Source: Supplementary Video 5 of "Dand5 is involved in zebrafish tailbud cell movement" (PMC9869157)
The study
The authors film GFP-labelled cells in the tailbud of living zebrafish embryos, near Kupffer's vesicle (KV, the fluid-filled left-right organizer), and compare wild type with mutants lacking dand5, which encodes a secreted Nodal inhibitor used in left-right patterning.

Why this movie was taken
It shows a homozygous dand5 mutant carrying Tg(sox17:GFP), for comparison with wild type. Single grayscale panel; bright signal is GFP. The line labels the KV cells, larger scattered endodermal cells, and a group of non-KV tailbud cells that includes a cluster posterior to the KV at the start. The KV is the large rounded structure near the centre. Confocal z-stacks, dorsal view, anterior up, embryo's left on the left. Filming starts at the 10-somite stage, one frame every 2 min, 21 frames. The printed clock runs from 0 to 40; its double-prime mark looks like seconds, but the stated interval makes it minutes. No scale bar is visible in the frames seen.

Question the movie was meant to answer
Without dand5, how do the GFP-positive tailbud cells and the KV behave over time, and how do the left and right sides compare?

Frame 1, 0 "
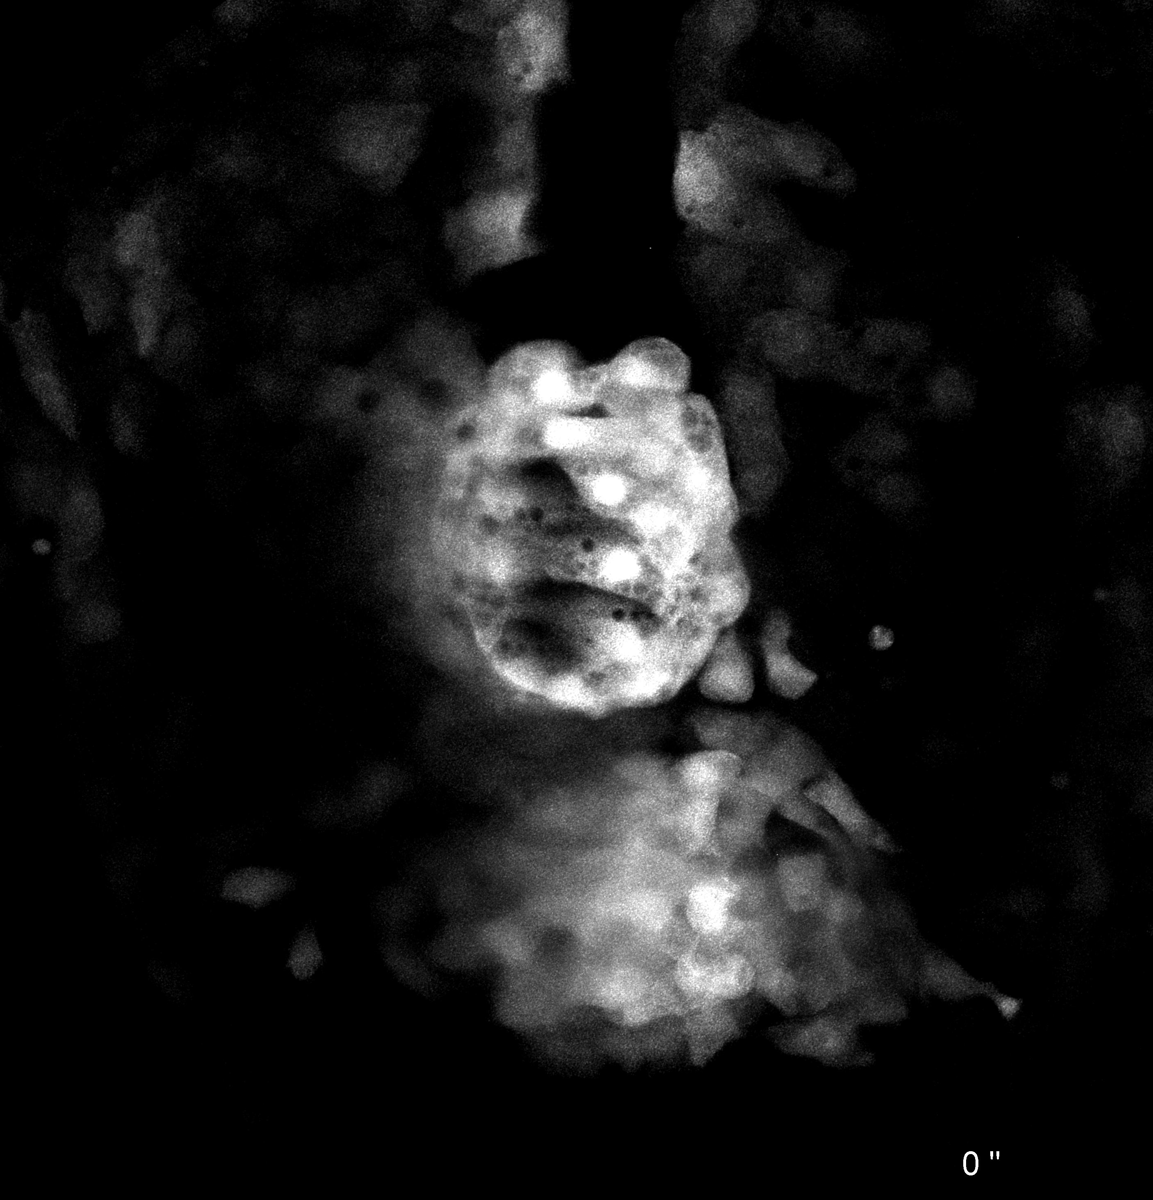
Sox17:GFP marks three populations here: the epithelial cells of Kupffer's vesicle, which descend from dorsal forerunner cells, larger scattered endodermal cells, and non-KV tailbud cells. In wild type, motile cilia in the KV lumen drive a leftward flow at about this stage. That flow lowers dand5 mRNA on the left, freeing the Nodal ligand Southpaw from inhibition there. This mutant lacks functional Dand5, so that left-right difference in inhibition should be lost, although cilia and flow need not be affected. The movie asks whether the tailbud cells and the KV then behave differently, and whether their sides still differ.

At 10 somites the KV is an intact, compact, rounded organ with a smooth posterior edge, so its epithelium still holds together. Darker areas within it probably belong to the lumen, while small dark spots look like vacuoles inside cells. Endodermal cells flank an unlabelled midline that fits the notochord. Behind the KV, non-KV cells form a dense cluster; a few elongated or wedge-shaped cells lie between it and the KV's right posterior edge, with fewer distinct counterparts on the left. One frame cannot show whether they are migrating, and the blurrier left side may hide some cells, so this asymmetry is only a starting point.

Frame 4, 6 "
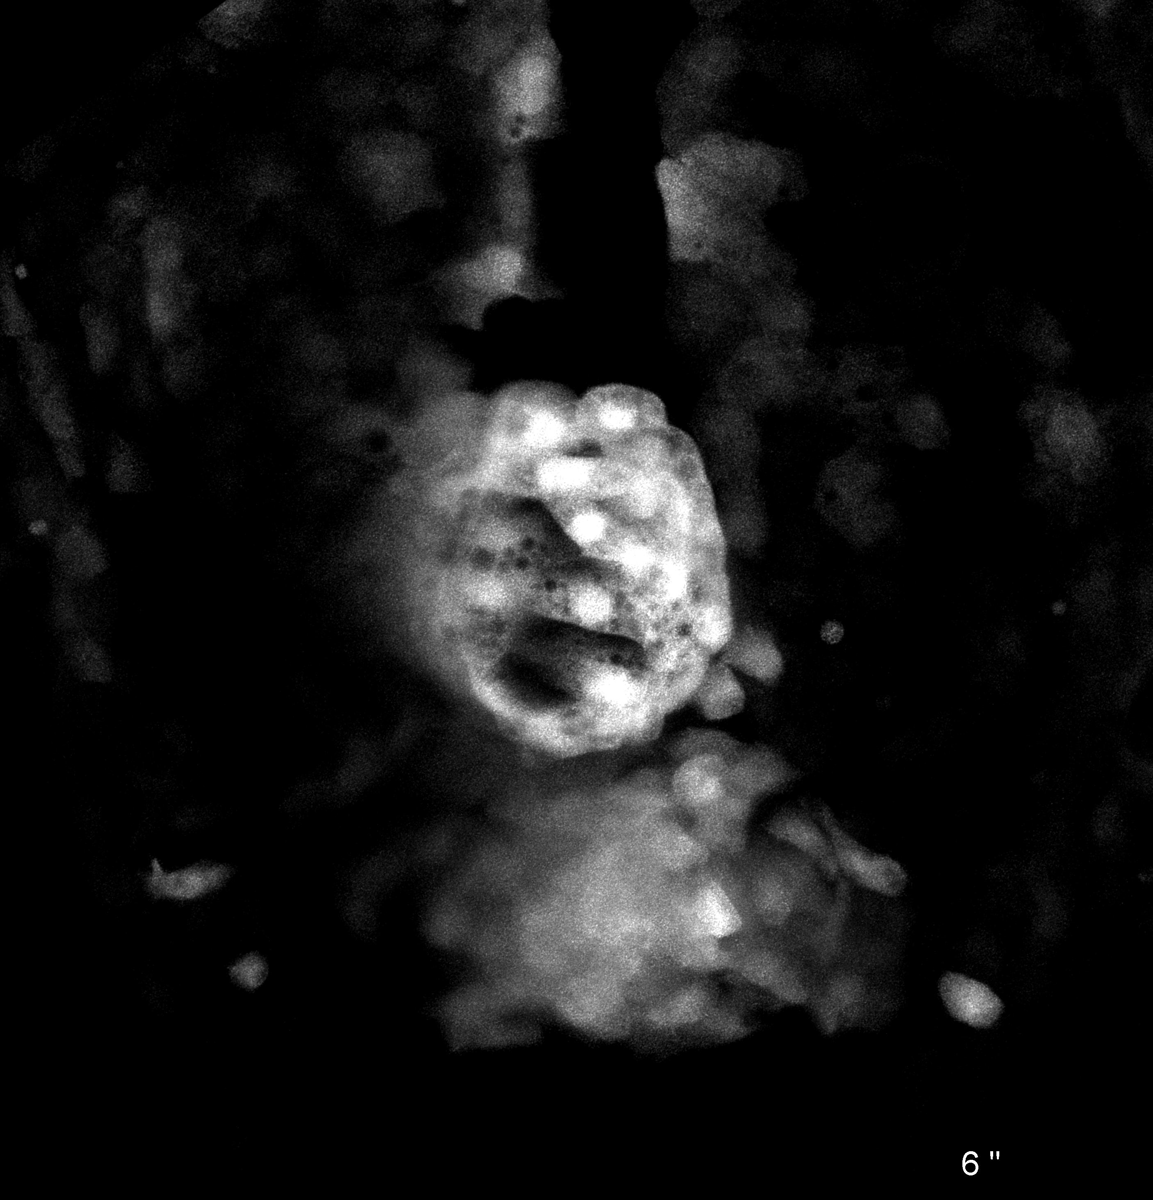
Non-KV tailbud cells are actively changing shape and position, while the KV holds its size and shape and travels tailward as a unit. The axial endoderm moves the same way, so this is probably axis extension plus some whole-embryo drift. The cluster's front margin moves back less, and the space between it and the KV narrows.

Drift cannot explain the two wedge-shaped cells at the KV's right posterior edge. The outer one closes on its neighbour within about 2 min, then slides forward along the KV flank, pulling in a pointed trailing process by 6 min. Both now touch the KV margin, which suggests crawling and possibly adhesion, so migration is now supported for these cells.

Other cells move outward: two behind and left of the KV shift further laterally, one with a spiky protrusion, while the process-bearing cell at the cluster's right edge shortens and detaches. Outward movement therefore occurs on both sides, though KV contact is clear only on the right; blur still limits the left view.

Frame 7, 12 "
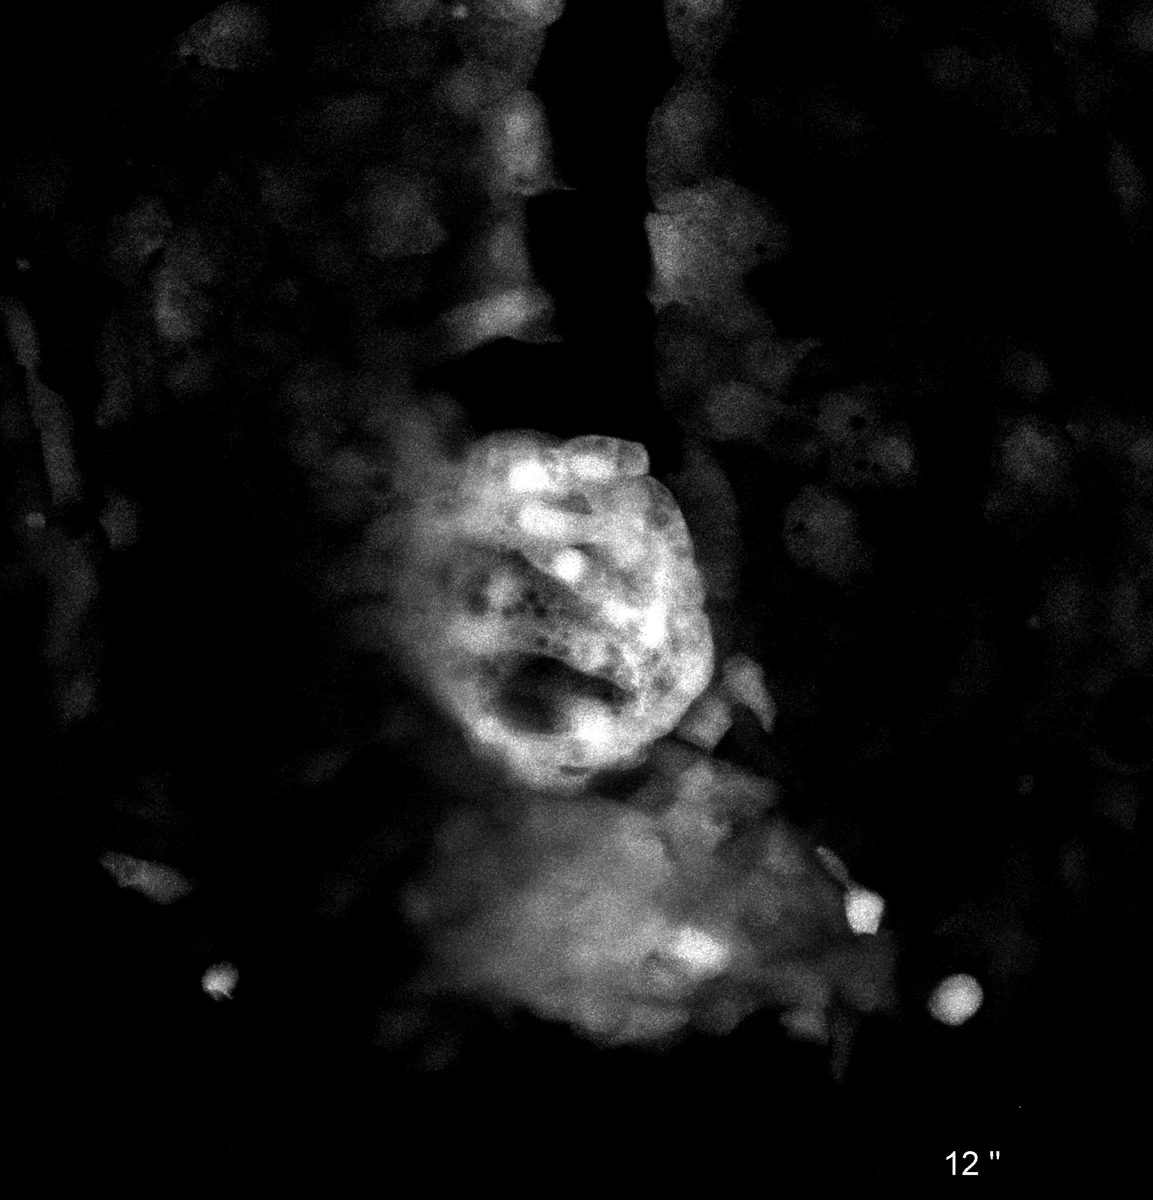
Axis extension probably keeps driving the KV tailward with its epithelium intact, since the axial endoderm beside the midline shifts by a similar amount. The KV's front edge now gains on its rear, so the organ begins to shorten slightly. The cluster's rear margin barely moves, so the KV closes on it. On the right, cells at the cluster's front stretch sideways and forward and now nearly bridge to the KV's posterior edge.

The two wedge cells mostly travel with the KV, so their forward progress along its flank has slowed. That fits adhesion, though being carried in shared tissue is also possible. They are still remodelling: the outer cell lengthens and extends a pointed rear process again.

At the cluster's right edge, an elongated cell gathers into a rounded body with a thin process, probably by actomyosin contraction; an isolated cell further out becomes spherical, which could be motility-related or rounding before mitosis. Neither has divided yet. On the left, the outermost cell becomes spindle-shaped and keeps moving laterally, faster than the KV's slight leftward drift. Left-sided motility therefore persists, but KV-contacting cells remain clear only on the right.

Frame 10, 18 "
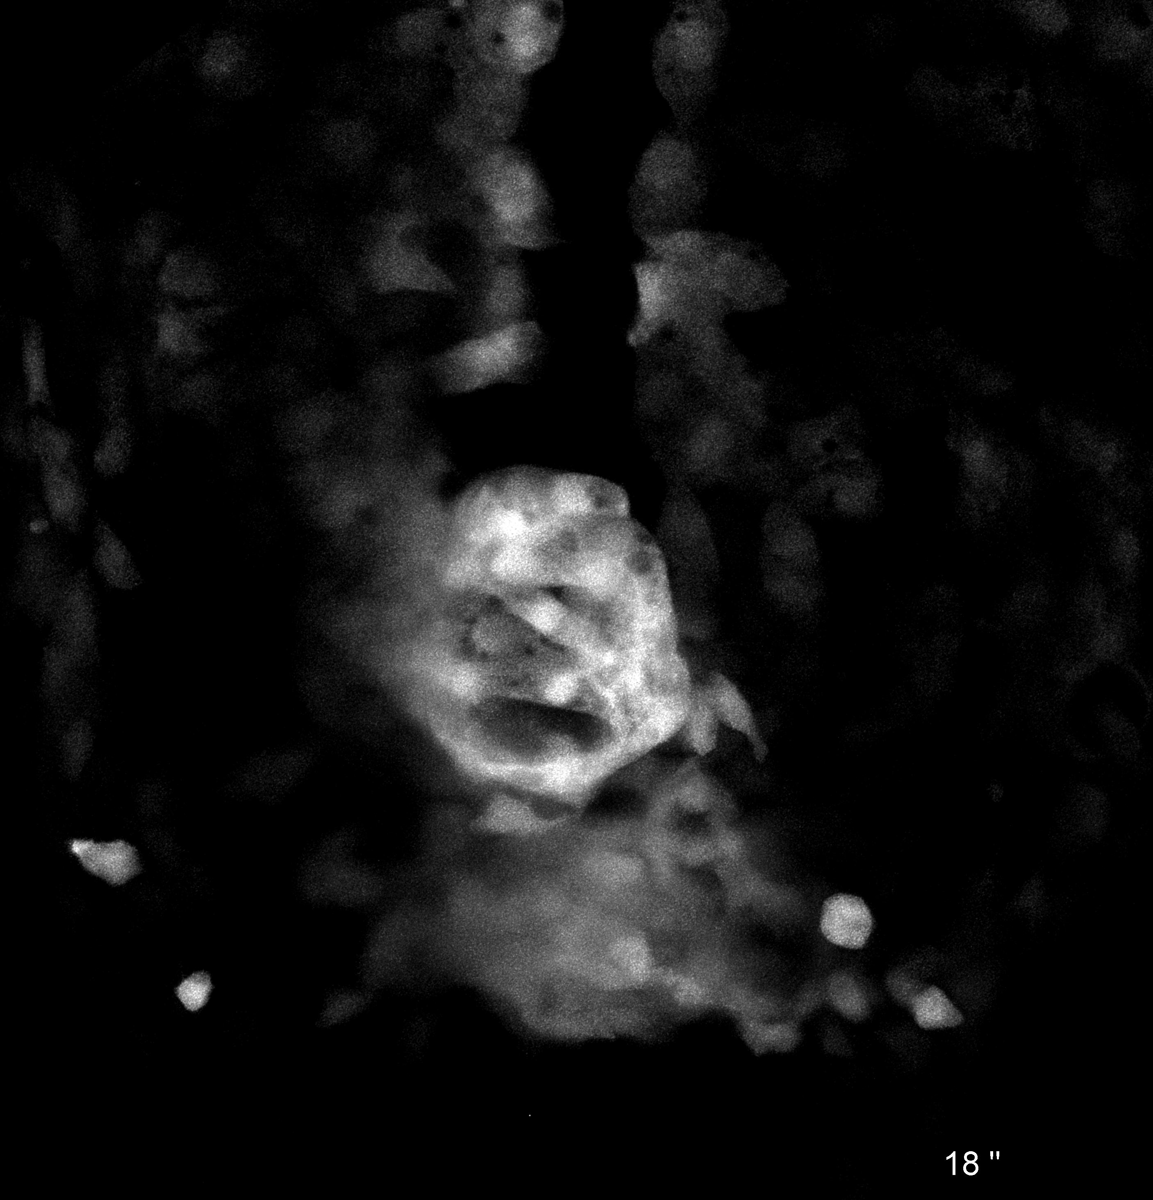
Kupffer's vesicle is probably being pushed tailward against the tailbud cells. The axial endoderm and the KV's front edge travel further than its rear edge, so the organ shortens a little more and its smooth rear contour becomes angular. Its epithelium remains continuous. A tilt in the focal plane could contribute.

A cell appears at the posterior KV margin, first as a small point and then as a flattened body separated by a dark seam. It could be a tailbud cell spreading onto the KV or a KV cell being extruded; its origin is not visible. It broadens contact beyond the right flank.

On the right, the inner wedge cell elongates along the flank and progresses forward relative to the KV, while the outer one mostly moves with it, so gliding resumes in only one. Further out, the process-bearing cell finishes retracting and becomes a free sphere. The isolated spherical cell becomes two-lobed at 14 min, and a dimmer body then draws away from it by 18 min while the brighter part becomes pointed. That sequence fits division, but a dimmer neighbour sliding out from behind would look similar. On the left, the outermost cell compacts and moves laterally and forward, against the tissue drift.

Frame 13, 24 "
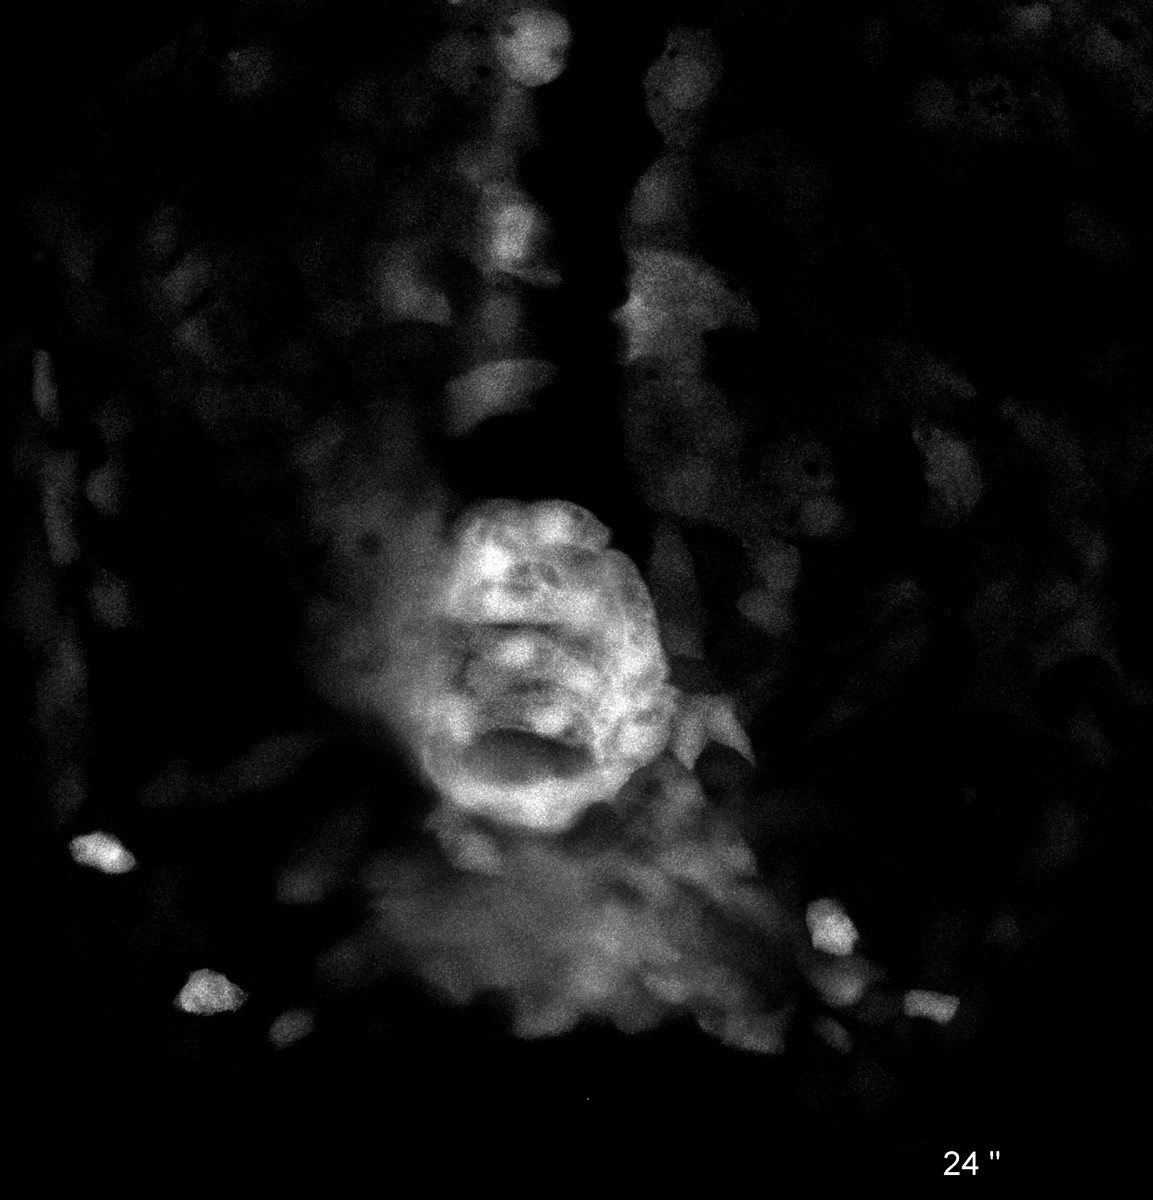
Tailbud cells keep migrating around Kupffer's vesicle, and contact is no longer clearest only on the right. The flattened cell behind the KV shifts left faster than the KV drifts, then stretches obliquely so one end meets the left posterior margin. That favours a motile tailbud cell over one extruded in place, though its origin remains unknown. On the right, both wedge cells lag the KV's tailward travel, so they advance along its flank, and cluster cells behind them now reach its posterior edge.

At the cluster's left rear edge, a cell tapers outward and then separates as an oval body, resembling the earlier detachment on the right. Further out, the lower left cell becomes spiky, spreads and moves inward, so not all outlying cells disperse.

The KV stops shortening and its rear contour rounds again, suggesting reversible deformation. Ahead of it, the endodermal columns draw closer, and a right-sided cell points a protrusion at the midline, probably endodermal convergence.

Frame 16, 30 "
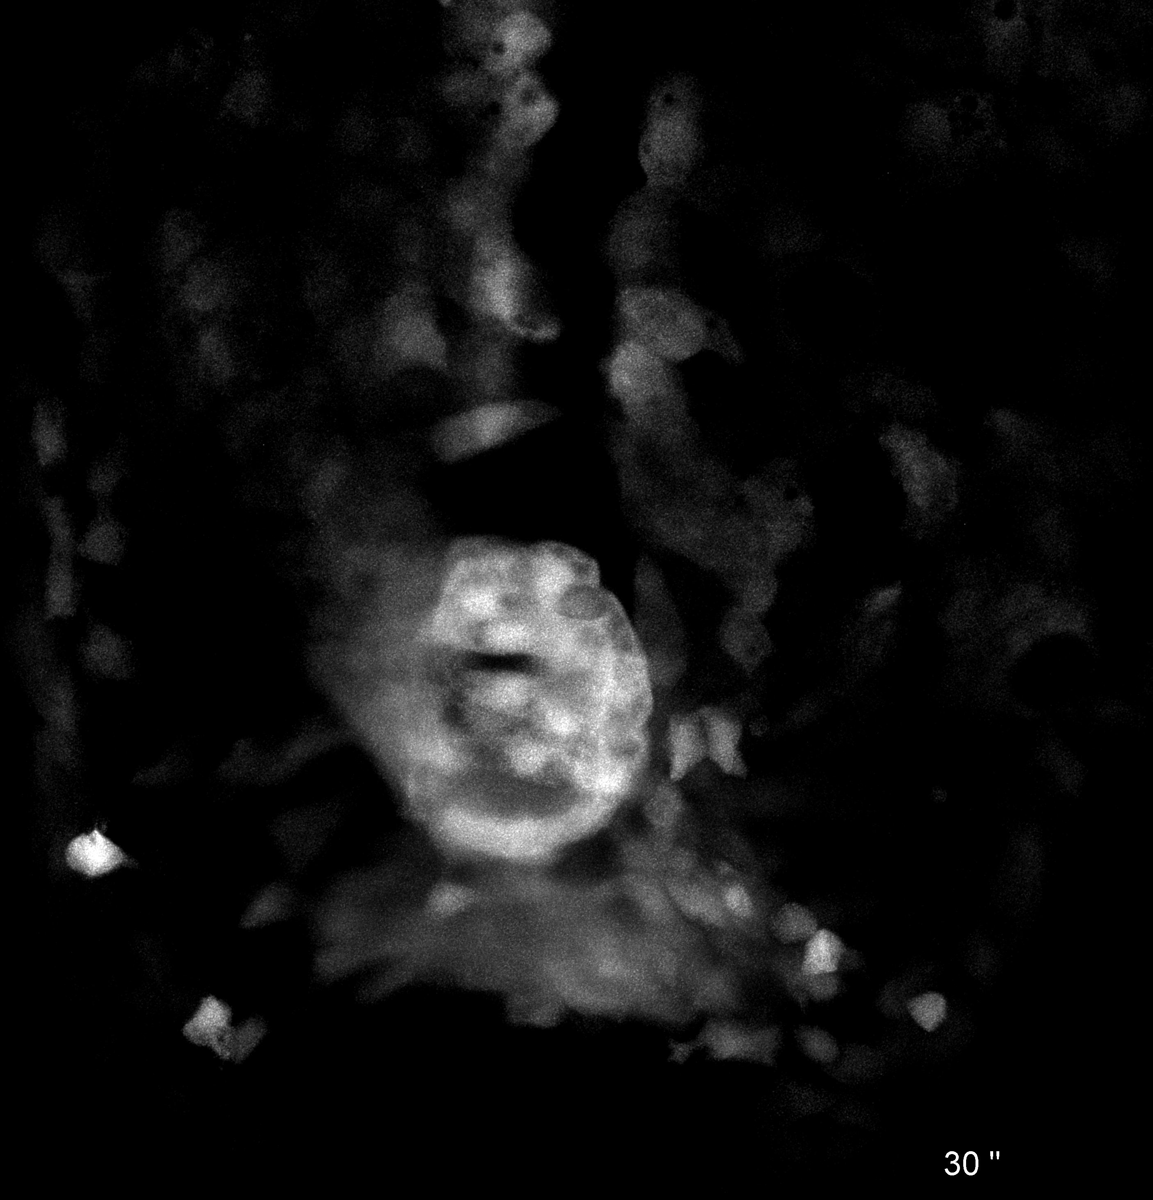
Tailbud cells are exchanging contacts as Kupffer's vesicle (KV) moves past them. Within about 2 min the right wedge cells lose visible contact with its flank, although they stay paired and keep lagging its tailward travel. The flattened cell behind the KV probably separates too, ending up at the cluster's front. Earlier adhesion therefore looks transient; cells may have been passing along the KV rather than joining it.

Dispersal continues on both sides. A cell separates from the cluster's right rear edge with a spiky process. On the left, the detached oval cell moves outward until it touches the lower spiky cell, while the outermost cell extends a forward process. The bright right-hand cell, spherical earlier, resolves into two rounded bodies joined at a waist by 26 min and apart by 30 min. Together they hold about as much signal as the single cell did, which supports division; the second body is only about half as bright, however, so a neighbour emerging from behind it is not excluded.

The KV stays closed but shortens again as its front outpaces its rear, so the earlier pause did not last. A rounded low-GFP area enlarges in its right anterior wall, probably a vacuole, though changing focus could expose it.

